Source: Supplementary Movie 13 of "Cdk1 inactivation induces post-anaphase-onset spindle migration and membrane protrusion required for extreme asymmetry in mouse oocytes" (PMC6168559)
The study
The authors film living mouse oocytes, stripped of surrounding cells, during the first meiotic division, and use drugs against the spindle, actin and the cell-cycle kinase Cdk1 to study spindle, chromosome and membrane behaviour.

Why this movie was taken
It is the solvent (DMSO) control for a set in which other oocytes received the spindle-depolymerising drug nocodazole and/or the Cdk1 inhibitor flavopiridol. DMSO was added at 6 h after germinal vesicle breakdown (GVBD). One oocyte is shown in a single panel. Green: spindle microtubules (SiR-Tubulin dye). Red: chromosomes (fluorescent histone H2B); overlap with green can look yellow or orange. Grey: brightfield view of the oocyte. Colours are inferred from the paper's matching movies. Fluorescence is a maximum projection of a confocal stack (about 50 µm deep, 3.5 µm steps). Frames are 5 min apart; the printed clock is hh:mm after GVBD, 06:00 to 06:50. No scale bar is visible in the frames supplied.

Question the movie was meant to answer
With solvent alone, how do the spindle, the chromosomes and the oocyte's outline behave over this period?

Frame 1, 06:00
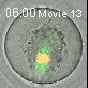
A mouse oocyte in meiosis I has to halve its chromosome set while losing very little cytoplasm. After GVBD, high Cdk1-cyclin B activity keeps chromosomes condensed and supports assembly of a bipolar spindle, which in mouse oocytes is organised by acentriolar microtubule-organising centres. From other work, actin carries this spindle from the centre toward the cortex, and chromatin nearing the cortex induces an actin-rich, polarised cap through Ran-GTP. Once APC/C destroys securin and cyclin B, homologues separate and one set leaves in a small polar body. The experiment asks how the spindle and falling Cdk1 activity contribute to chromosome and membrane behaviour; this oocyte, given only DMSO, supplies the baseline.

At 6 h the oocyte appears to be in metaphase I or late prometaphase. H2B-marked chromosomes form one compact, fairly thick band across the spindle's middle, with SiR-Tubulin extending on both sides, so homologues have not visibly separated. The spindle is already off-centre and points roughly end-on at the nearest cortex, one pole close to it, which suggests that migration is well advanced. A granular zone, probably organelle-rich cytoplasm, surrounds much of the spindle and the cell centre. The oocyte is still round, with no protrusion or polar body in view.

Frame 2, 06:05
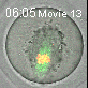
The oocyte is holding in metaphase I. The H2B-marked chromosomes remain in one band with SiR-Tubulin on both sides, and no gap has opened to show homologues parting. The band's edge looks a little more ragged, which could be bivalents making small movements under kinetochore-microtubule tension, but the change is too small to call the start of anaphase. By inference, enough securin and cyclin B remain to keep separase inhibited and Cdk1 active.

The spindle keeps its off-centre position and orientation, with no clear net advance toward the nearby cortex, and the oocyte stays round. Some granules around the spindle have rearranged, probably through ordinary organelle movement in a cytoplasm stirred by actin and motors, although a slight focus change could contribute. So far, solvent alone has neither collapsed the spindle nor triggered a membrane response, as a baseline should show.

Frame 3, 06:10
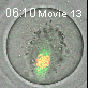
The oocyte is probably entering anaphase I. Over five minutes the H2B-marked chromosome mass has lengthened by roughly a third to a half along the spindle axis while becoming no wider across it. It now has ragged projections toward both poles and small gaps inside, as expected if homologues are starting to be pulled apart. The likely trigger is APC/C-driven loss of securin and cyclin B, which frees separase to cleave cohesin along the chromosome arms and lowers Cdk1 activity. Two distinct sets are not yet resolved, so a tilted plate or bivalents stretching under tension could still explain part of the change.

The whole spindle has also started to move. Both SiR-Tubulin ends have shifted about 3 µm toward the nearby cortex, after almost no shift in the previous interval, while spindle length has not changed. In other mouse oocytes, spindle speed rises about eightfold shortly after anaphase onset (PMC7341875), so this advance supports the anaphase reading. Without elongation, early separation may rely mainly on pulling toward the poles. A small H2B spot on the cortical side could be a leading chromosome or just noise. The oocyte is still essentially round, so spindle movement precedes any visible membrane protrusion.

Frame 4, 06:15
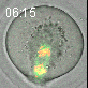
The oocyte is now clearly in anaphase I, confirming the tentative call at 06:10: homologues have parted into two H2B-marked sets with SiR-Tubulin, probably the early central spindle, filling the gap. The sets have moved by similar amounts either side of the spindle's midpoint and are now about a quarter of an oocyte diameter apart, roughly 18 µm assuming a typical oocyte size. The spindle has lengthened by only about 5 µm, so pulling toward the poles probably did most of the work. The small cortical-side H2B spot still leads, which favours a real chromosome over noise.

The membrane has responded within the same five minutes. The cortex facing the outer set bulges into a broad, low protrusion between flattened flanks, and the leading end of the SiR-Tubulin array reaches into it. In other mouse oocytes the migrating anaphase spindle induces such an out-pocketing (PMC7341875), so the advance seen at 06:10 followed by a bulge at the spindle's tip fits that sequence. Ran-GTP from the approaching chromatin and falling Cdk1 activity probably also alter the actomyosin cortex there; neither is reported here. No cleavage furrow has yet enclosed the outer set.

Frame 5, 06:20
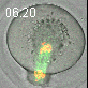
The oocyte is extruding the outer chromosome set into a forming polar body. The broad bulge has become a sharply shouldered protrusion, and that set now sits in its neck, mostly beyond the line of the main cortex. The protrusion's tip has advanced little. The flanking cortex has instead drawn inward and the main cell body has flattened along the spindle axis, so contractile actomyosin around the base is probably shaping the protrusion. Microtubules still cross the neck, so cytokinesis is incomplete.

Anaphase has continued: the sets are about half again as far apart as at 06:15, roughly 28 µm on the same size assumption. SiR-Tubulin has strengthened between them and faded beyond the inner set, consistent with microtubules bundling into a central spindle while polar fibres shorten. Sliding in this midzone may now add to poleward pulling. The inner set and the granular zone have both shifted away from the protrusion, so bulk cytoplasmic movement may contribute too.

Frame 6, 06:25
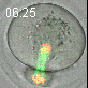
The oocyte has moved the outer chromosome set fully into the forming polar body, and anaphase is slowing. The H2B-marked sets are now roughly 33 µm apart on the same size assumption, a smaller gain than in the previous interval. The inner set has hardly moved, so nearly all the separation comes from the outer set travelling outward, and the spindle's midpoint has shifted 2–3 µm toward the polar body.

The central spindle has become narrower, straighter and denser in SiR-Tubulin, probably because crosslinkers such as PRC1 and kinesins bundle antiparallel microtubules as Cdk1 activity falls. Midzone sliding alone should push both sets apart, so the one-sided movement suggests that the spindle is still migrating outward while it lengthens, or that the inner set is anchored. Cytoplasm flowing into the protrusion could also carry the outer set.

The polar body has widened with little advance of its tip, while the cortex at its base has drawn further inward. The dark boundary across the base, fainter at 06:20, has sharpened, consistent with actomyosin furrowing, though the overlapping rim of the main cell could look similar. Microtubules still cross it without obvious pinching, so cytokinesis is incomplete.

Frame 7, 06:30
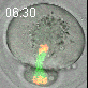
The oocyte has moved from separating chromosomes to closing off the polar body. The H2B-marked sets are still about 33 µm apart on the same size assumption, no farther than at 06:25, so anaphase movement has essentially stopped. The outer set has spread into a flatter band across the spindle axis, and the inner set has shifted slightly sideways, turning the spindle more squarely to the base.

SiR-Tubulin is now narrowest just on the oocyte side of the dark boundary, by roughly a fifth compared with 06:25, and flares toward the outer set. This is the first sign of pinching, probably an actomyosin ring pressing the central spindle into a midbody precursor, though bundling alone could narrow it. Microtubules still cross, so cytokinesis is incomplete.

The polar body has widened and rounded without its tip advancing, consistent with cytoplasm filling it as its base tightens. Small rounded blebs have appeared along the flanking cortex, perhaps from high contractility, although a focus change could have revealed them.

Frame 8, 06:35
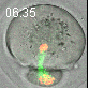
The oocyte is tightening the connection to its polar body, strengthening the earlier evidence for pinching. SiR-Tubulin just inside the dark boundary has narrowed by over a third since 06:30, and the central spindle within the oocyte has thinned too, whereas the array still flares on the polar-body side. A contractile ring is probably compacting microtubules into a midbody precursor, while bundling and loss of outer microtubules could thin the rest. Microtubules remain continuous across the base, so abscission is not evident.

The two H2B-marked sets are still about 33 µm apart on the same size assumption, so separation has effectively stopped. The outer set has moved sideways, farther than the polar body itself, bending the microtubule array at the base. Uneven ring contraction or cytoplasmic flow could do this, as could rotation of the polar body. The inner set has become rounder and more compact, with a short tail toward the midzone, probably chromosomes clustering after anaphase, although a changed viewing angle could contribute.

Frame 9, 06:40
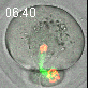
The oocyte is still closing off its polar body, and the half-spindle outside has swung sharply aside. The outer H2B set has moved sideways and back toward the base, so the microtubule array now bends steeply where it crosses. Straight-line separation has dropped to about 30 µm on the same size assumption, but the path along the bent array is no shorter, so this is reorientation rather than chromosomes being pulled back.

The outer set now looks like a ring with SiR-Tubulin in its hollow, probably a chromosome plate turned toward the viewer. Its overlap with the dark boundary is probably projection, not re-entry. A new crease divides the polar body into two lobes, suggesting twisting or uneven cortical contraction, though overlapping membrane folds are possible.

SiR-Tubulin is concentrated at the bend while the array inside the oocyte has thinned and dimmed, supporting midbody formation as other microtubules are lost. The link persists, so abscission is not evident. The inner set has barely moved.

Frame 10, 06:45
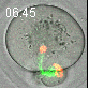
The oocyte's outgoing half-spindle keeps swinging sideways around the linked base, and the microtubule array now bends at nearly a right angle, its outer arm lying almost parallel to the boundary. The outer H2B set is now a band across the end of that arm, as expected if the ring at 06:40 was the same plate turned toward the viewer. The polar body has shifted the same way, and its trailing lobe has become smaller and fainter. This favours the polar body rolling on its tether, probably under uneven cortical contraction, though the half-spindle may also turn inside it.

Part of the outer set now overlaps the oocyte, but the boundary persists, so projection remains likelier than re-entry. Straight-line separation falls to about 27 µm on the same size assumption, yet the bent path has grown from roughly 37 to 41 µm, mostly in the outer arm. That arm probably turned from pointing partly along the viewing axis to lying across it, though it may also have lengthened.

SiR-Tubulin in the outer arm has brightened strongly while the oocyte-side arm thins into faint strands. Microtubules may be lost unevenly and bundled more tightly outside, but the arm's new orientation and the dark boundary beneath it could raise its apparent brightness. The link remains, so abscission is not evident.

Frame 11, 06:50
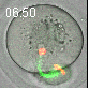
The oocyte's outgoing half-spindle has nearly stopped swinging: the outer H2B set has moved little and only tilted, now as a thicker clump with a thin tail, probably a plate seen closer to edge-on. The polar body has shifted further the same way, and its trailing lobe has shrunk to a small dark wedge beside the tether, leaving one main lobe. This fits rolling on the tether, with uneven contraction easing.

The main cell body is rounding up again, slightly narrower across and with its flattened base bowing outward, probably as cortical tension relaxes after furrowing. The compact inner set has moved about 2 µm the same way as the bowing base, so straight-line separation falls to roughly 25 µm on the same size assumption, again without evidence of chromosomes being pulled back.

SiR-Tubulin stays dense in the curved outer arm, while faint strands still join the inner set, so abscission is not evident. With solvent alone, the oocyte has thus separated its chromosomes and pushed one set out into a polar body, but it has not visibly completed cytokinesis, and microtubules still link the two sets.

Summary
A mouse oocyte in meiosis I separates homologous chromosomes on an off-centre spindle, so one set leaves in a small polar body and most cytoplasm stays behind. From other work, APC/C-driven loss of securin and cyclin B starts anaphase, and the spindle then accelerates into the cortex and induces the protrusion (PMC7341875). This oocyte held one H2B-marked band between two SiR-Tubulin half-spindles at 06:00–06:05. At 06:10 the chromosome mass stretched and the whole spindle moved about 3 µm toward the cortex (assuming a typical oocyte size). Two sets were clear at 06:15, when the facing cortex first bulged over the spindle's leading end. By 06:25 the outer set lay inside the protrusion, a dense central spindle joined the sets, and separation had nearly stopped at about 33 µm. The microtubules narrowed just inside the polar body's base at 06:30–06:35, probably under a contractile ring. From 06:35 the outgoing half-spindle swung sideways, bending about a right angle by 06:45. At 06:50 the polar body remained linked by microtubules, so abscission was not seen.

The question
With solvent alone, the oocyte kept a bipolar spindle, separated its chromosomes into two sets and reorganised the spindle into a narrow microtubule bridge. Its outline changed from round (06:00) to locally bulged (06:15), then to a flattened cell body bearing a distinct polar body (06:25–06:40), with partial rounding by 06:50. The movie answers this clearly for one oocyte: spindle advance came before bulging, and bulging before narrowing at the base. As a control for timing it is weak. This oocyte entered anaphase about 10 min after DMSO, much like the paper's description of a flavopiridol-treated oocyte, whereas its other DMSO control (Supplementary Movie 8) was still in metaphase at 07:20. It is better as a control for form and sequence. Cdk1 and actomyosin activity were not measured, so their roles remain inferred.

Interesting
1. The outgoing half-spindle swings about 90° after the base narrows, as the polar body shifts the same way. Smaller sideways swings follow narrowing in the untreated oocyte of Supplementary Movie 7 and the DMSO oocyte of Movie 8, so this need not be a defect or a DMSO effect. Uneven cortical contraction may roll the polar body on its tether. The swing is clear, its cause is not. Imaging myosin II and membrane in 3D, then inhibiting contraction locally after furrowing, would test this.

2. SiR-Tubulin fades in the oocyte-side arm but brightens in the outer arm (06:45–06:50). The fading is firm; the brightening is partly exaggerated by the arm's orientation and the dark boundary beneath it. The untreated oocyte of Movie 3 also loses oocyte-side signal faster, but in Movie 8 the outer arm fades first, so a generally more stable polar-body array is not supported. Photoactivated tubulin in many oocytes would compare turnover on each side.

3. The inner chromosome set becomes compact while the outer spreads as a plate or ring (06:35–06:45). Chromosome clustering may differ between the two compartments, but the two sets cover similar areas in Movies 7 and 8 for much of this stage, so viewing angle may explain much of it and confidence is low. Isotropic 3D H2B imaging across many oocytes would measure both volumes.

